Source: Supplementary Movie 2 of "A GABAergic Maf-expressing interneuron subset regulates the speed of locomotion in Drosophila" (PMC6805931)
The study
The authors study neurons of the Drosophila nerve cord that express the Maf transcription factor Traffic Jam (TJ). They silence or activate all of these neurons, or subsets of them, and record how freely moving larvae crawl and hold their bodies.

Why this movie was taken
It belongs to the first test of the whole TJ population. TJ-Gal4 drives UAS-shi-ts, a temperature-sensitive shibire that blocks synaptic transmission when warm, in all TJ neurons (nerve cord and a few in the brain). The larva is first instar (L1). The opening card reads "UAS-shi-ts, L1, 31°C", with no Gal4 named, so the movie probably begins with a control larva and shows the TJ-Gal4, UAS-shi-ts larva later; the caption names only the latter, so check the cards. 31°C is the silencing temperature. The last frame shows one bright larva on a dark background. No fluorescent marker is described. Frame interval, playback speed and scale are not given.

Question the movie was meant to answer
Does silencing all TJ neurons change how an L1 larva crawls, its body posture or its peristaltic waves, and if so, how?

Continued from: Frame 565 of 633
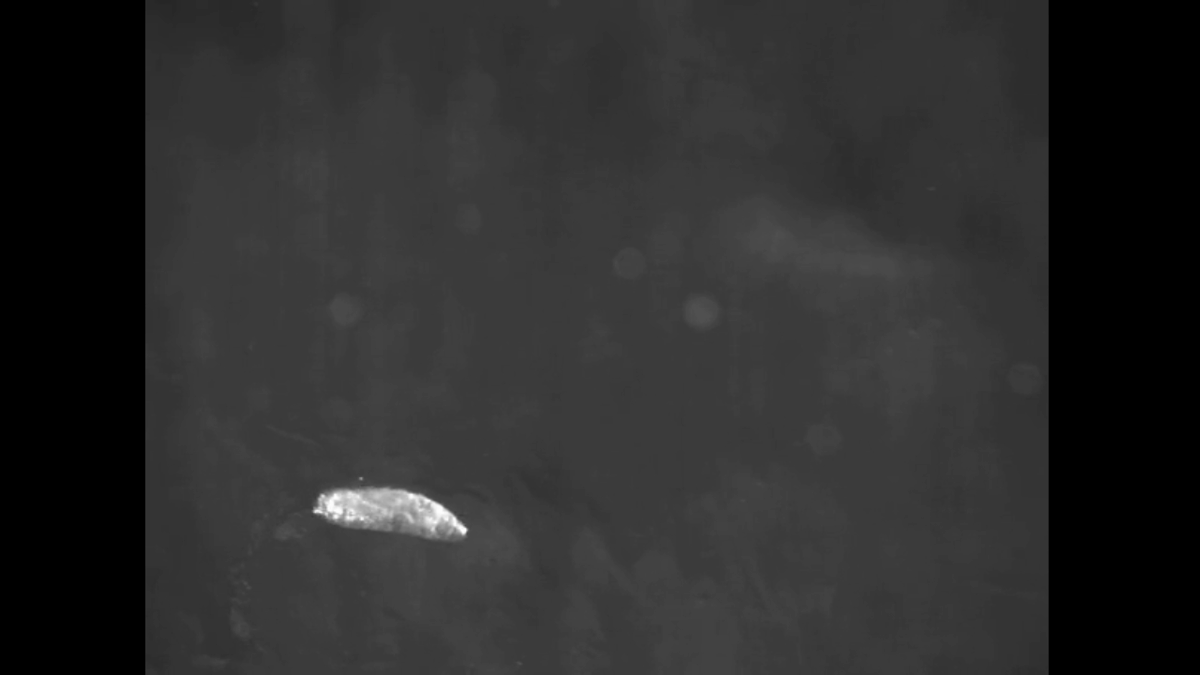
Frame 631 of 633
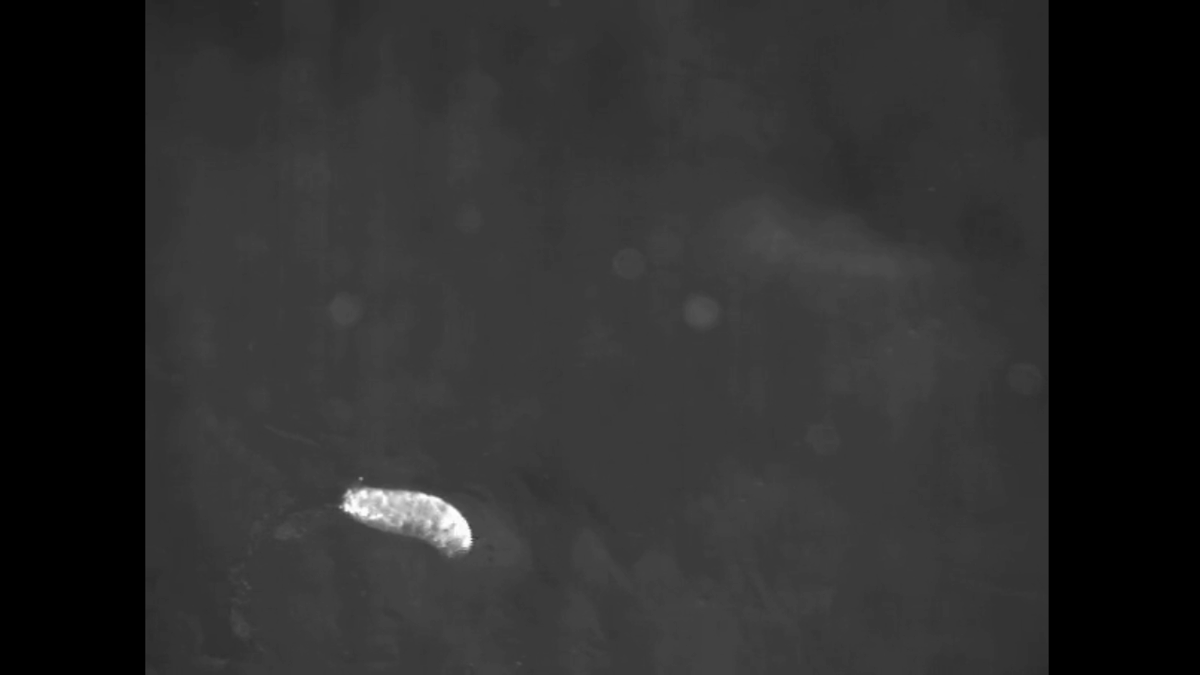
The larva with silenced TJ neurons completes two more strides and then, just before the movie ends, draws back its head and hooks its front toward the concave side. Up to about frame 615 progress holds at its earlier slow pace: the tail pulls up twice, the head extends in between, and the body gains about one-fifth of a length. At its fullest extension the trunk is the longest and among the straightest it has been, so its muscles can still release.

The tail then holds or slips back a little while the head retracts by about one-sixth of a body length and curls strongly, leaving the front broad and blunt and cancelling most of the head's gain. As in the earlier curl, no tail pull-up drives it, so the front muscles seem to contract on their own rather than as a wave arrives. An exaggerated head sweep or aborted turn fits this, as does a ventral bend in a rolled animal.

Other work shows that inhibitory premotor interneurons called PMSIs confine motor neuron bursts and so influence crawling speed (PMC10499525). Losing similar TJ cells could weaken strides or prolong front contraction, but nothing here reports that. The movie ends before release, and one larva cannot settle the cause.

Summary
A Drosophila larva crawls by sending waves of muscle contraction from tail to head. Motor neurons in the nerve cord shorten each segment, interneurons time its onset and release, and the pressurised body fluid helps re-extend it. The movie gives no real times, so I use frames.

The control larva, carrying UAS-shi-ts without Gal4 (from frame 73 to 315), strode forward at 31°C with a slender trunk. Each wave took about 22-24 frames from tail to head, and the head often jumped forward as the tail began the next stride. It gained about half a body length per 80 frames, and its front bent briefly to either side.

A second card (frame 331) introduced TJ-Gal4, which should stop TJ neurons releasing transmitter. That larva was already arched at frame 403. It gained about one-seventh of a body length by frame 483, a further quarter by 565 and a fifth by 615. Tail pull-ups were still followed by head extension. Twice, near frames 490 and 631, the front curled sharply while the tail stayed planted; after the second curl the movie ends.

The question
The movie answers this partly. The larva with silenced TJ neurons crawls at about half the control's speed, if playback matches, and keeps a bend to one side averaging about 20°, against 8° in the control; compare frames 233 and 315 (control) with 483 and 631. Its tail pulls up almost as often (about every 31 frames against 29), but each stride gains only about one-tenth of a body length instead of nearly one-fifth. Smaller steps, rather than fewer, therefore explain most of the slowing. Tail-to-head waves persist, so TJ output is not essential for starting or repeating them, but they are weaker and less regular, and the head slips back more.

Waves can be followed in the control. In the silenced larva they are clear only along the concave flank, and the contraction of single segments cannot be timed in either animal. Slow release through lost inhibition is therefore only a guess. With one larva per genotype, no Gal4-only control and unstated playback speed, the size of the effect is uncertain. Neither the TJ subset responsible nor the plane of the bend can be identified.

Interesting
First, stride size and stride rhythm separate: cadence is nearly normal while the step is about halved. In other work, normal larvae change speed mostly through stride frequency (PMC10409504), so this may be weak contraction rather than a slower gait. Confidence is moderate for this larva, low for the cause. Muscle calcium imaging in crawling larvae could compare contraction strength and duration.

Second, the two sharp curls start without a tail pull-up, and bend is only weakly related to body length, so the bending is not simply part of each wave. The larva always curls to the same side, turns about 30° that way, and a faint curved track behind it suggests that it had been turning before filming. Exaggerated turning, left-right imbalance or a ventral bend in a larva lying on its side could each explain this. Confidence is low. Filming from two angles with one body side marked, across many larvae, would separate these.

Third, the head slips back further than in the control, by up to about one-sixth of a body length against one-twentieth. The front may grip poorly, or front muscles may contract out of turn. Confidence is low to moderate. High-speed imaging of the mouth hooks and denticle belts, with segmental muscle calcium, could distinguish them.

